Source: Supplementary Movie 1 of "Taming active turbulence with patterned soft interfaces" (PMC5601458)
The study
The authors build a cell-free gel from purified bovine brain tubulin, clusters of Drosophila kinesin-1 motors made in E. coli, ATP as fuel, and polyethylene glycol (PEG), which bundles the microtubules. The gel condenses as a thin layer where water meets a surfactant-coated oil. They ask how the type of oil affects the layer's motion.

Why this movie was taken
It is the reference case, with the layer on an isotropic silicone oil that has no internal pattern. Single panel, grayscale fluorescence; about 3% of the tubulin is labelled, so bright means microtubules and dark means few or none. The matching figure is a confocal image, 375 × 375 µm, with 700 µM ATP, 0.8% PEG and oil viscosity 12.5 Pa s; the movie is probably the same experiment. The printed clock (min:sec) runs from 00:00 to 04:59, about 1 s per distinct frame. Scale bar 50 µm.

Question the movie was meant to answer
How are the microtubule bundles arranged on an unpatterned oil, and how does this arrangement change, if at all, over five minutes?

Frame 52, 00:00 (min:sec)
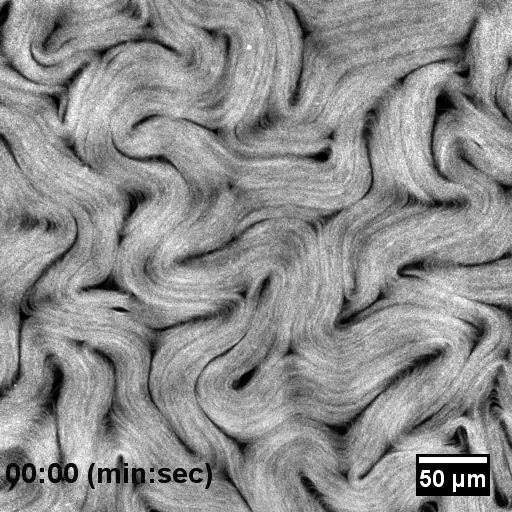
The microtubules form a dense sheet of bundles that is already strongly folded, as expected of an active nematic: a layer whose rods align locally but share no overall direction. PEG pushes microtubules together by depletion, and kinesin clusters bridge neighbours, each motor spending ATP to step toward the plus end. In earlier work on this mixture, motors slid microtubules of opposite polarity past one another, so bundles extended and broke, while parallel pairs were walked along without relative sliding [PMC6104062]. The surfactant-coated interface confines this to two dimensions, and the oil across it resists the flow by viscous drag. Because this oil has no internal direction, any pattern should come from the gel itself, and the movie asks whether it lasts.

Here neighbouring bundles run parallel for tens of micrometres, then curve into arcs and hairpins pointing every way. Narrow, microtubule-poor gaps mark where alignment fails. Some end inside a hairpin, the geometry of a +1/2 defect; others are three-cornered, with bundles curving past each side, as in the close-up, suggesting −1/2 defects. Fine strands fringe or span several gaps, probably bundles being pulled apart or rejoining. The folding suggests that bend instability developed before filming began, but one frame cannot show whether motors are still driving flow.

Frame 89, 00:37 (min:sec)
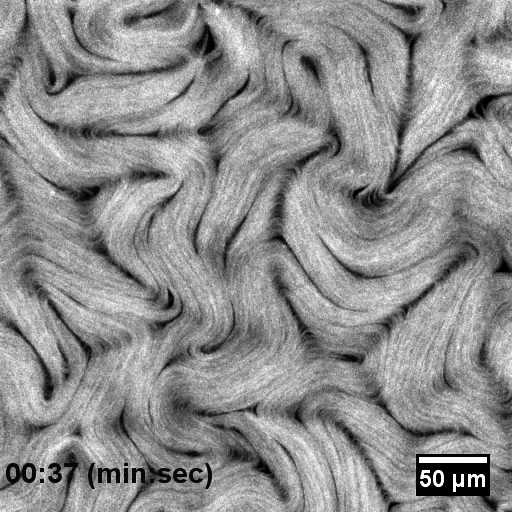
The motors are clearly still driving flow, which settles what the first frame left open. Within six seconds the sheet's folds are still recognisable but distorted; by about 20 s few can be traced, and by 00:37 the map of bundles and gaps is almost entirely new. What seems to be one bright speck rides the layer about 35–40 µm, roughly 1 µm/s, while bundles elsewhere move differently, so this is not drift of the whole layer.

On the right, aligned bundles bend into a deep U. A small slit opens inside the bend at about 00:26, and the alignment there gains a +1/2 and a −1/2 core 10–15 µm apart. The slit widens into a gap crossed by fine strands as the +1/2 runs on into the bend at about 4 µm/s, so this looks like the birth of a defect pair. Motor-driven extension probably buckles the bundles until they split, the usual route to new pairs. The neighbouring gap closes in from above, led by another +1/2; it comes within about 12 µm of the −1/2 by 00:32 and neither is found afterwards, so those two probably annihilate. Passive relaxation should straighten the folds; instead, new ones of similar size replace them, with no shared direction, suggesting ATP-fuelled active turbulence.

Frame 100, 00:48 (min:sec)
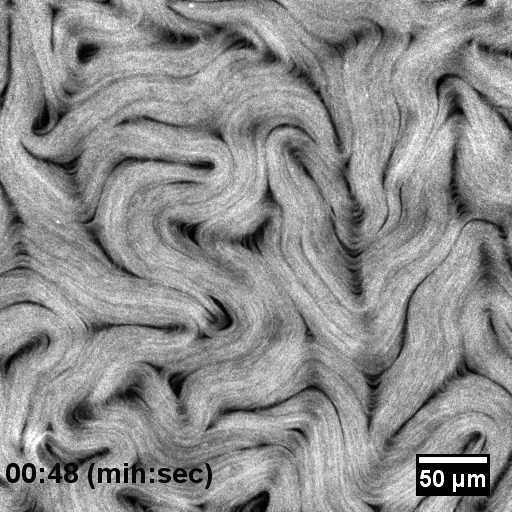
The sheet is still extending and buckling, and its motion now shows which way the motors push. In the deep U, the bundles inside drive into the bend: its +1/2 core advances nearly 50 µm in 10 s, and the smooth curve sharpens into a V. Along the V's axis a narrow seam appears, crossed by fine arched strands, so bending has concentrated into a kink line where bundles are probably being split. The gap itself narrows as bundles rejoin around its tip.

A hairpin left of the centre also travels about 47 µm, rounded end leading. Head-first motion is what +1/2 defects do in extensile nematics, and the alignment around both has that charge. At 4–5 µm/s they outrun a single kinesin-1 (just under 1 µm/s in other work), probably because sliding adds up along many microtubules. Elsewhere, new arches form beside the U and strand-spanned gaps open, so folding is renewed, still without a shared direction.

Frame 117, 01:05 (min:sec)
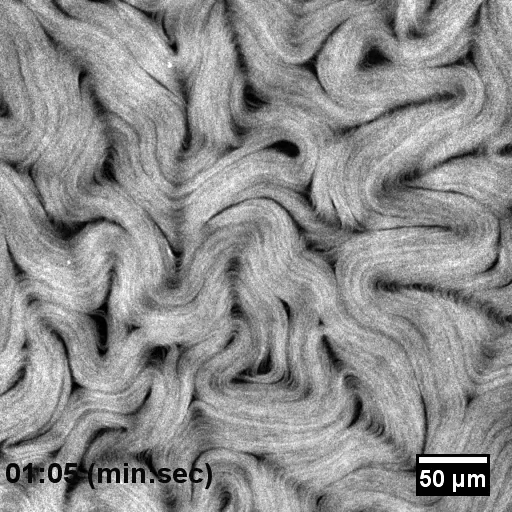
The motors keep destabilising whatever order they create: bundles that line up soon lengthen, buckle and fold again. Right of the old V, bundles running along its axis are crossed by strand-spanned cracks within about six seconds. By 01:05 they have folded sideways into stacked hairpins pointing alternately left and right, roughly across the earlier alignment, as expected of bend instability. The V's own seam has closed, so bundles have probably rejoined there.

Defects are also steered by neighbours. The long-slit hairpin near the centre advances about 55–60 µm head first (over 3 µm/s), fitting a +1/2 defect. The one below it slows and curls into a whorl, while its trailing seam heals to a small three-cornered gap, probably −1/2. Another hairpin drives toward that gap but turns aside, so I see no annihilation. The band between them then buckles into arches about 100 µm apart. Folding is still renewed without a shared direction.

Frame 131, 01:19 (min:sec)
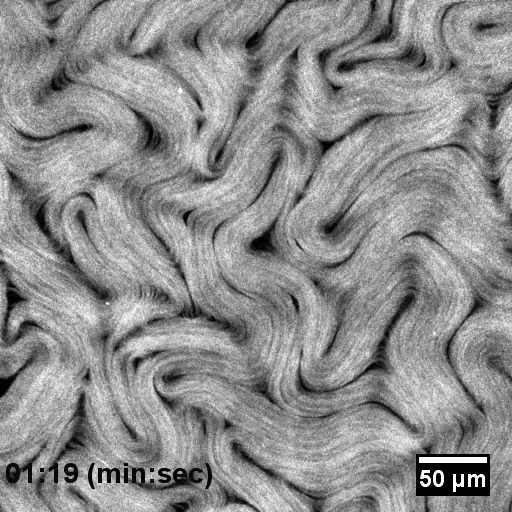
The sheet is now extending mainly by driving neighbouring hairpins in opposite directions, which stretches and aligns the bundles between them. On the left, a sharp V descends about 25 µm while the arch beside it climbs nearly 40 µm as a narrowing finger; on the V's other side, a second arch climbs almost 70 µm at about 5 µm/s. Both arches move head first, fitting +1/2 defects. Motors sliding antiparallel microtubules would produce this opposed motion; drift would not. On the right, a leftward hairpin covers about 50 µm (4 µm/s), trailing a long aligned band.

The V runs at about 2–3 µm/s for seven seconds, then slows against a transverse band. The strands around its tip give way to a three-cornered gap, and from about 01:12 the alignment there is that of a −1/2, so the V has lost its +1/2 head, probably as the wrapping bundles parted. Behind it, the chevron-crossed seam heals to a thin line between parallel bundles. The whorl's triangular gap also flattens and closes. Meanwhile, aligned bundles at lower right buckle into a new arch: order is still transient, with no shared direction.

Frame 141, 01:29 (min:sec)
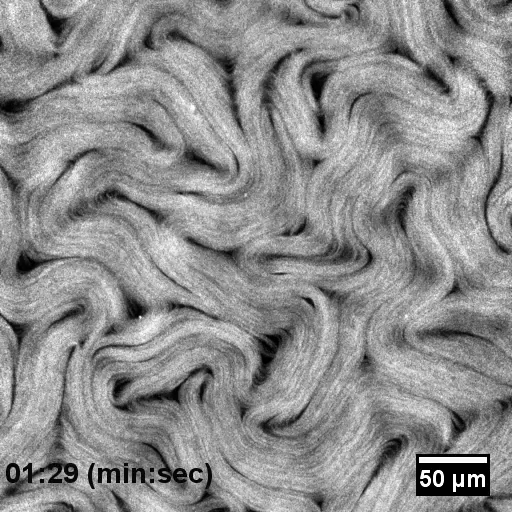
The motors are now breaking up the bands they had just aligned. The long band behind the leftward hairpin is cut from below by an arch whose core climbs about 60 µm in 10 s (6 µm/s), head first like a +1/2 defect, while a second, right-facing bend crossed by arched strands opens in the band. Bundles between the two opposed hairpins flatten into a narrow fold. The three-cornered gap ahead of the leftward one thins to a seam, but that hairpin persists, so I cannot claim annihilation.

On the left, bundles turn a sharp bend and part inside it. This strand-crossed crack spans roughly 80 µm by 01:29, running toward the climbing finger, whose slit thins to a curved line. The crack's advancing end is a +1/2 core that moves at about 5 µm/s, head first, while its rear end moves the same way at only about 2.4 µm/s, close to a bright speck nearby (roughly 2.5 µm/s). The crack therefore lengthens because its leading bend outruns the flow, and it gains a little more by joining a fainter dark line in its path. Bundles are probably parting in the wake of this defect.

Meanwhile the old V's seam heals completely. Below the centre, another strand-spanned gap tears open as a hairpin sweeps past. Splitting and rejoining still coexist, without a shared direction.

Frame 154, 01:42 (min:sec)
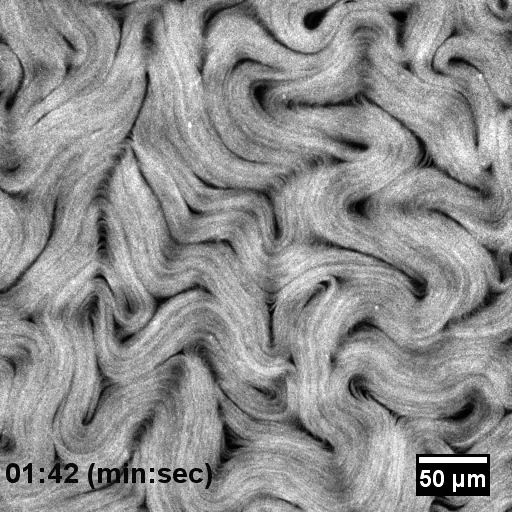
The motors are now folding a wide aligned band across many neighbouring bundles at once. Left of centre, the long diagonal band stays fairly straight until about 01:35, then buckles within seven seconds into a zigzag with crests roughly 70-80 µm apart. Successive bundles kink almost in register, forming stacked chevrons, so the bend instability acts on the whole band. Extending bundles, held sideways by their neighbours, probably have no other way to take up the added length.

Where these folds meet, bending concentrates into a steep kink line of about 125 µm, crossed by ladder-like arched strands. Its slit climbs roughly 35 µm in 7 s, about 5 µm/s, again the pace of a +1/2 defect that leaves a line of parted bundles behind it.

From the narrow central fold, a hairpin runs about 60 µm down and to the right at nearly 5 µm/s, head first, as a +1/2 defect would. Meanwhile the strand-spanned gap below the centre closes by about 01:35, so rejoining still accompanies splitting.

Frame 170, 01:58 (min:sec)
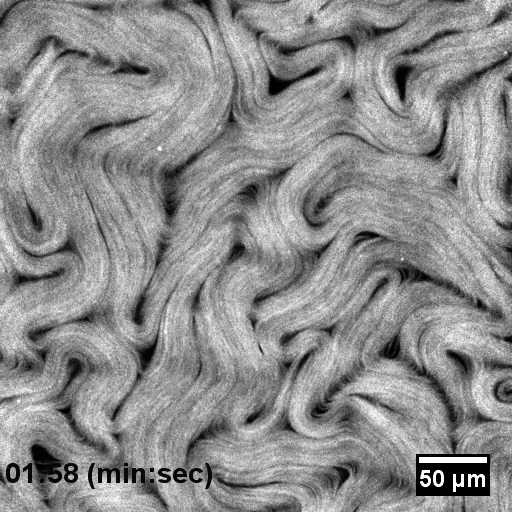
The motors have not let the zigzag settle. Its chevrons sharpen by about 01:47-01:50, then their limbs lengthen into a broad aligned band running roughly across the old axis. This is what bend instability should do when extension continues: the fold grows until it becomes the new alignment.

On the right, a long-slit hairpin drives about 40 µm head first in 8 s (5 µm/s), consistent with a +1/2 defect, then stalls, and its slit shrinks to a strand-spanned, roughly three-cornered gap. Beside it an arch climbs the opposite way at about 3 µm/s. A bright speck just ahead of the arch climbs at a similar rate, so here the flow carries the bend along. From about 01:50, though, strand-crossed parting spreads sideways from the arch, joining a remnant of the slit in a seam of about 75 µm. Bundles are probably failing where the opposed flows stretch and bend them.

Near the bottom, a closed loop flattens and elongates, as extensile sliding predicts. There is still no shared direction.

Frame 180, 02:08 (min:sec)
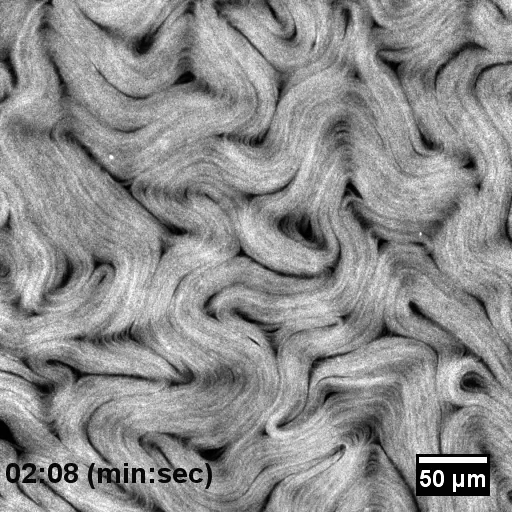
The sheet is now failing along its kink lines, as motors fold aligned bands until neighbouring bundles part. At lower left, a strand-crossed crack spreads from inside an arch toward a nearby hairpin, spanning roughly 55 µm by 02:03. By 02:08 most of the strands are gone, leaving a clean, narrow seam of about 100 µm. Bridging bundles have probably broken or swung parallel to it, so the ladder look seems to be an early stage of splitting. A similar kink line at upper left becomes a straight boundary of about 100 µm.

The lower-left hairpin's end advances about 35 µm in 10 s, and the band ahead bends rightward into stacked curves. At upper right, a hairpin drives downward at nearly 4 µm/s and narrows into a long finger, again like a +1/2 defect. Right of centre, the wide diagonal band buckles into a sharp upward crest. Two bright specks move in different directions, at about 3.5 and 2 µm/s, confirming local flows. Order remains transient, with no shared direction.

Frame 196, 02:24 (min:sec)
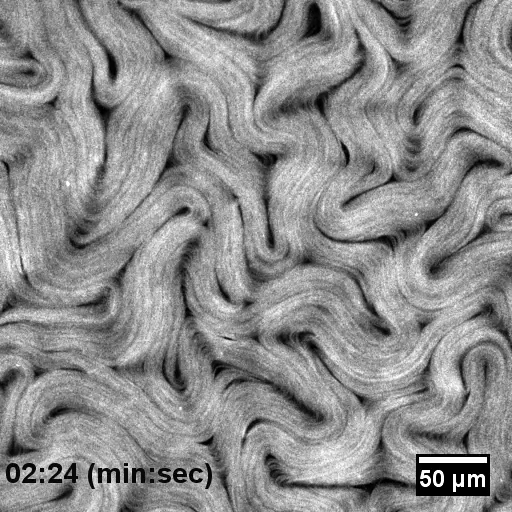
Motors are turning a broken kink line into moving hairpins. At upper left, the clean boundary noted at 02:08 heals within about 8 s, so a finished split can rejoin. Beside it, a ladder-crossed seam darkens to about 60 µm by 02:13, then most of it closes too. As it heals, a bend at one end climbs at about 3 µm/s and a hairpin at the other retreats down and left at about 3.5 µm/s, leaving a three-cornered gap between. Two bends leaving a roughly stationary gap fits +1/2 defects separating from a −1/2, though I cannot trace every charge to its origin.

The adjoining band folds as well: its hairpin drives downward about 80 µm at 5 µm/s, opposite to the climbing bend, so opposed sliding again draws bundles into long parallel limbs. Near the lower right edge, a microtubule-poor gap grows until 02:21, then collapses to a seam within 3 s, probably squeezed by converging flow. Folding remains without a shared direction.

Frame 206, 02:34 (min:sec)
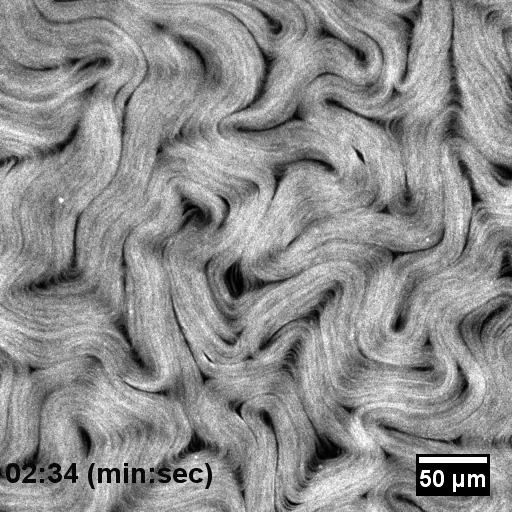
The layer's extension is now visible within one limb. Right of centre, the end of a leftward hairpin's slit advances about 50 µm, head first, while a bright speck in its limb moves down and slightly right. Their separation roughly doubles, from 50 to 100 µm in 10 s, as expected if motors slide bundles apart, although the slit end is a defect and need not move with the material.

Below it, a U drives down and left at nearly 5 µm/s, again +1/2-like, and flattens the hairpin ahead into a thin seam. The arch beside it climbs and splays open, while the three-cornered gap between shifts only about 10 µm.

Bends also fail by widening. From about 02:29, the slit of a downward hairpin at the centre opens into a strand-crossed hole roughly 25 µm long, probably because bundles are drawn away faster than they rejoin. At lower centre, another hairpin's interior becomes a three-cornered gap. Order remains local.

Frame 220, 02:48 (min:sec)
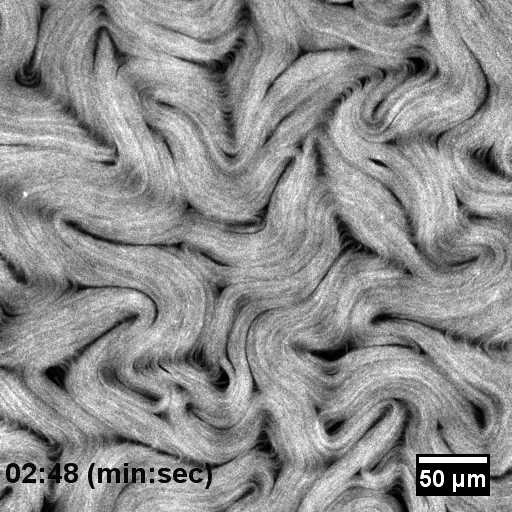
The sheet is recycling its failures: splits that open in one fold become boundaries of newly aligned bands. Below the centre, two ladder-crossed bends join by 02:41 into a seam about 100 µm long. Its strands largely vanish, and by 02:48 much of it is a thin S-shaped line between parallel bundles. The seam's upper bend advances about 40 µm, head first, so it probably draws bundles into line behind it. The strand-crossed hole at the centre narrows and heals within about 9 s, so such widening need not be lasting failure.

The U to its right fails differently. Its slit opens into a three-cornered gap by 02:39, with the alignment of a −1/2, as the U's own +1/2 moves away down and to the left. A ladder-crossed seam reaches rightward from the gap, and along it comes a second +1/2, about 40 µm from the gap at 02:39. By 02:43 this hairpin points left beside the gap and the two cores are within about 15 µm. It is therefore closing on the −1/2 rather than being born beside it, although I do not see them annihilate.

Above, bands buckle into a V and an opposing crest about 60 µm apart, each with strand-crossed kink lines. Folding is still renewed without a shared direction.

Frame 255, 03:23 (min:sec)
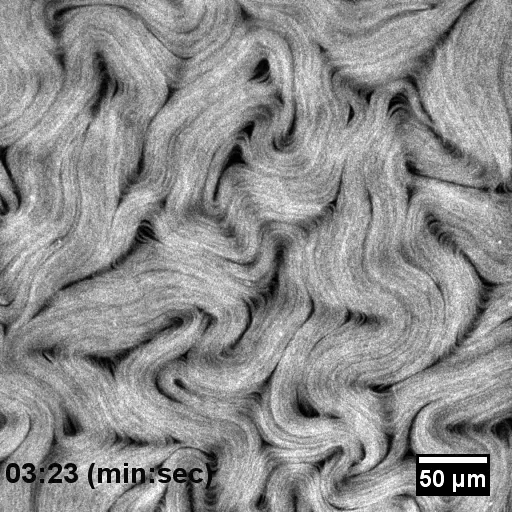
The motors have run a full order-to-disorder cycle in one place: two opposed hairpins draw bundles into a long band, and continued extension then folds it. Right of centre, a hairpin climbs about 100 µm between 02:48 and 03:11, head first at 4-5 µm/s. Some 50 µm to its left, a ladder-crossed bend descends about 60 µm from 03:00 to 03:17, at nearly 4 µm/s. Both fit +1/2 defects. By 03:11 the bundles beside and between them are nearly straight and parallel, but by 03:17 they undulate in register and by 03:23 they swing through a broad S. The driven alignment therefore lasts only seconds.

The descending bend's seam loses its strands by 03:17 and then largely closes as the bend slows, leaving a three-cornered gap, so healing again follows splitting. Near the centre, a leftward hairpin ends as strand-spanned gaps, where bundles have probably parted. Fold size is not visibly changing, and no shared direction has emerged.

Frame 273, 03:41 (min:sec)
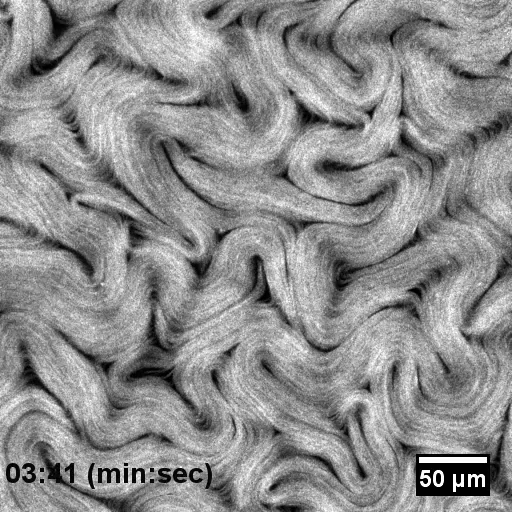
The layer's extension now shows in a whole domain. At the centre, a bowl of curved bundles becomes outlined by strand-crossed partings, and by 03:29 it is a lens with bundles running along its length. From then to 03:41 it lengthens from about 100 to 160-170 µm and thins, its ends moving apart. That fits motors sliding antiparallel microtubules within it, although opposed flows beside it could also stretch it. Much of its upper and lower seams then heals, returning it to the sheet as an aligned band.

Its right end pushes into the broad S, whose bends tighten in 18 s into stacked hairpins pointing alternately left and right. Strand-crossed gaps open inside the bends, and one narrows to a slit: the bend instability running on.

Toward the lower left, a hairpin's core instead opens into a gap, flattened but still strand-spanned at 03:41. Extension, folding, splitting and healing still coexist, without a shared direction.

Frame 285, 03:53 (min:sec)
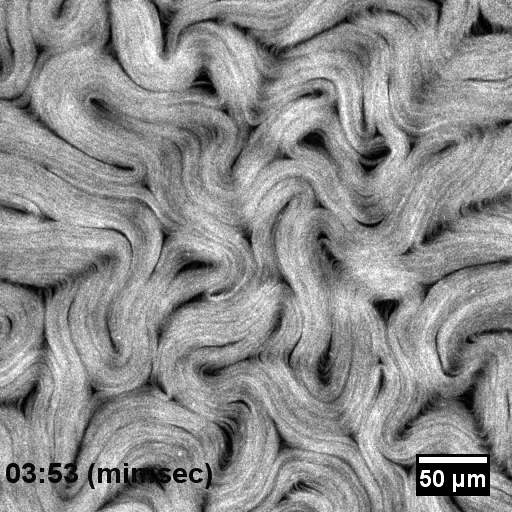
The motors have undone the aligned band left by the lens. An arch below drives about 48 µm up and right, head first, speeding from roughly 3 to 5 µm/s, as a +1/2 defect would. The band above it stays fairly straight until about 03:47, then bows over the arch. To its left, bundles still smooth at 03:49 undulate in register by 03:53. Extension probably buckles the band while the arch sets where it folds.

Above the band, the slit inside a U widens by 03:45 into a three-cornered gap. At about 03:46 a new defect pair appears there: a −1/2 stays in the gap while a +1/2 bend runs rightward at about 5 µm/s, drawing out a strand-crossed seam. The two separate from about 20 to 60 µm by 03:52, as the gap collapses to a line. This is how extension makes defects: bent bundles part, and the motile half leaves the other behind.

Left of centre, a finger drives downward, slows and curls into a hook. The flattened gap noted at 03:41 largely closes by 03:45, while another strand-spanned gap opens near the bottom: healing and splitting still coexist, without a shared direction.

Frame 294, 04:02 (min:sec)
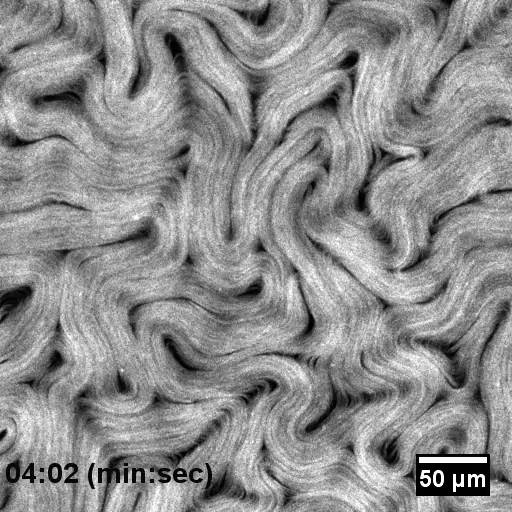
The motors have amplified the undulation seen at 03:53 into a new fold. Beside the central arch, the rippled bundles are drawn into a deep U whose slit descends nearly 50 µm in 9 s. The arch climbs up and right about 40 µm at almost the same speed. Both move head first at about 5 µm/s, fitting opposed +1/2 defects, and the ripples straighten into long parallel limbs between them. Buckling therefore supplies the next alignment, as with the earlier zigzag.

The limb trailing down and right from the arch meets the opposite fate: smooth bundles there ripple almost in register by 04:02. The slit of the neighbouring downward hairpin tears into a strand-spanned gap, and a ladder-crossed seam spreads rightward from it, probably where bending exceeds what bundles can bear.

Elsewhere, the seam at far right and a kink line at left lose most strands and thin as bundles rejoin. There is still no shared direction or obvious slowing.

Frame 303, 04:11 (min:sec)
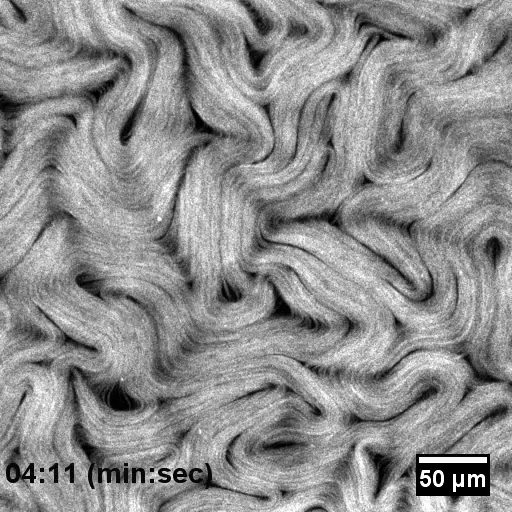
The motors have ended the opposed motion of the central U and arch within seconds. The U's core keeps descending, slowing to about 4 µm/s, and draws its limbs into a straight band, but by 04:11 it opens into a strand-spanned gap. The arch stops climbing and parts along a ladder-crossed seam of about 50 µm, reaching the neighbouring hairpin's three-cornered gap. That hairpin drives down and right at about 3 µm/s, its slit becoming long and clean.

Below the U, a rightward bend leaves a three-cornered gap behind. The strand-crossed parting inside it advances about 55 µm while the outer bend moves about 30 µm, again suggesting that partings outrun the bundles around them. The ripples noted at 04:02 sharpen into stacked chevrons above a ladder-crossed kink line.

At left, the nearly straight band buckles into crests and troughs as another U descends into it, probably setting where it folds. Below the centre, a hairpin's slit heals. There is still no shared direction.

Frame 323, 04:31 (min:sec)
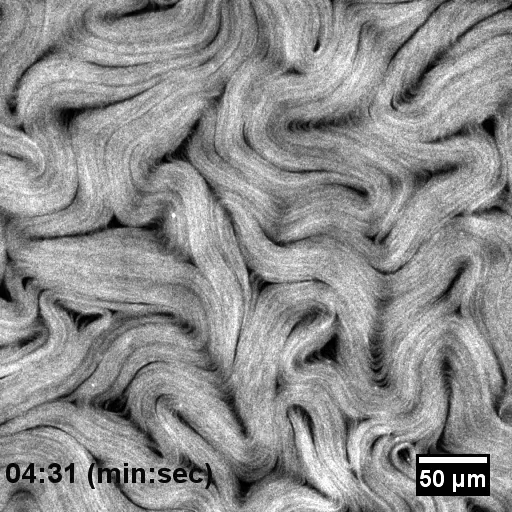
The motors are now stretching the band drawn out by the central U. Between 04:11 and 04:21 it lengthens from about 110 to 150 µm while clearly narrowing, and its lower end advances at nearly 3 µm/s. A bright speck beside its middle shifts only about 10 µm in 20 s, so drift cannot explain this; motor sliding probably can, helped by neighbouring flows. By 04:31 its upper end has curled into an arch.

To the right, partings link into a seam about 180 µm long by 04:18, bordering aligned bundles. The seam largely heals, but by 04:24 those bundles buckle into a V, whose ladder-crossed kink line then grows to about 70 µm. Alignment again fails by bending.

At left, the descending U tears along its curved base, leaving a flat band beneath a clean seam of about 100 µm. A finger curls into the strand-spanned gap below, which closes by about 04:24. Activity persists without a shared direction.

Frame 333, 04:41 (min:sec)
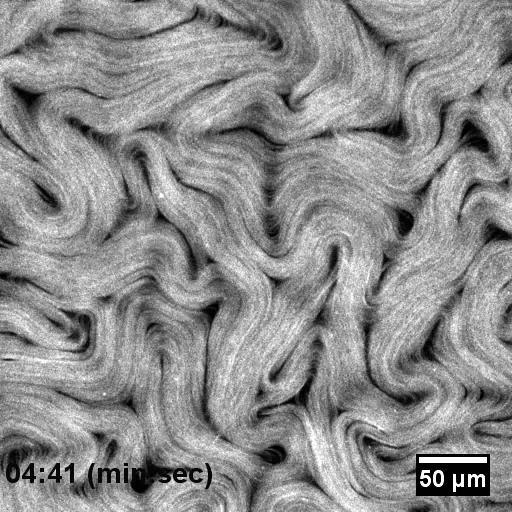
The motors have buckled the flat band on the left that the torn U left behind, another cycle of alignment and folding. Its upper seam heals by about 04:34; by 04:41 the band bows into a crest and neighbouring trough. Beneath the crest, an arch climbs roughly 45 µm, +1/2-like, so it probably sets where the extending band folds.

The central arch also climbs, by about 50 µm at roughly 5 µm/s, while a small U to its right descends. The limb between them straightens, again by opposed motion. Above, the ladder-crossed seam lengthens to over 100 µm and thins. The smoothly curved bundles beneath it kink into a V after about 04:36, and by 04:41 a new strand-crossed kink line spans about 60 µm.

Meanwhile the kink line noted at 04:31 largely loses its ladder as bundles rejoin. At upper right, a hairpin's slit closes behind a three-cornered gap opening at its bend. There is still no shared direction or obvious slowing.

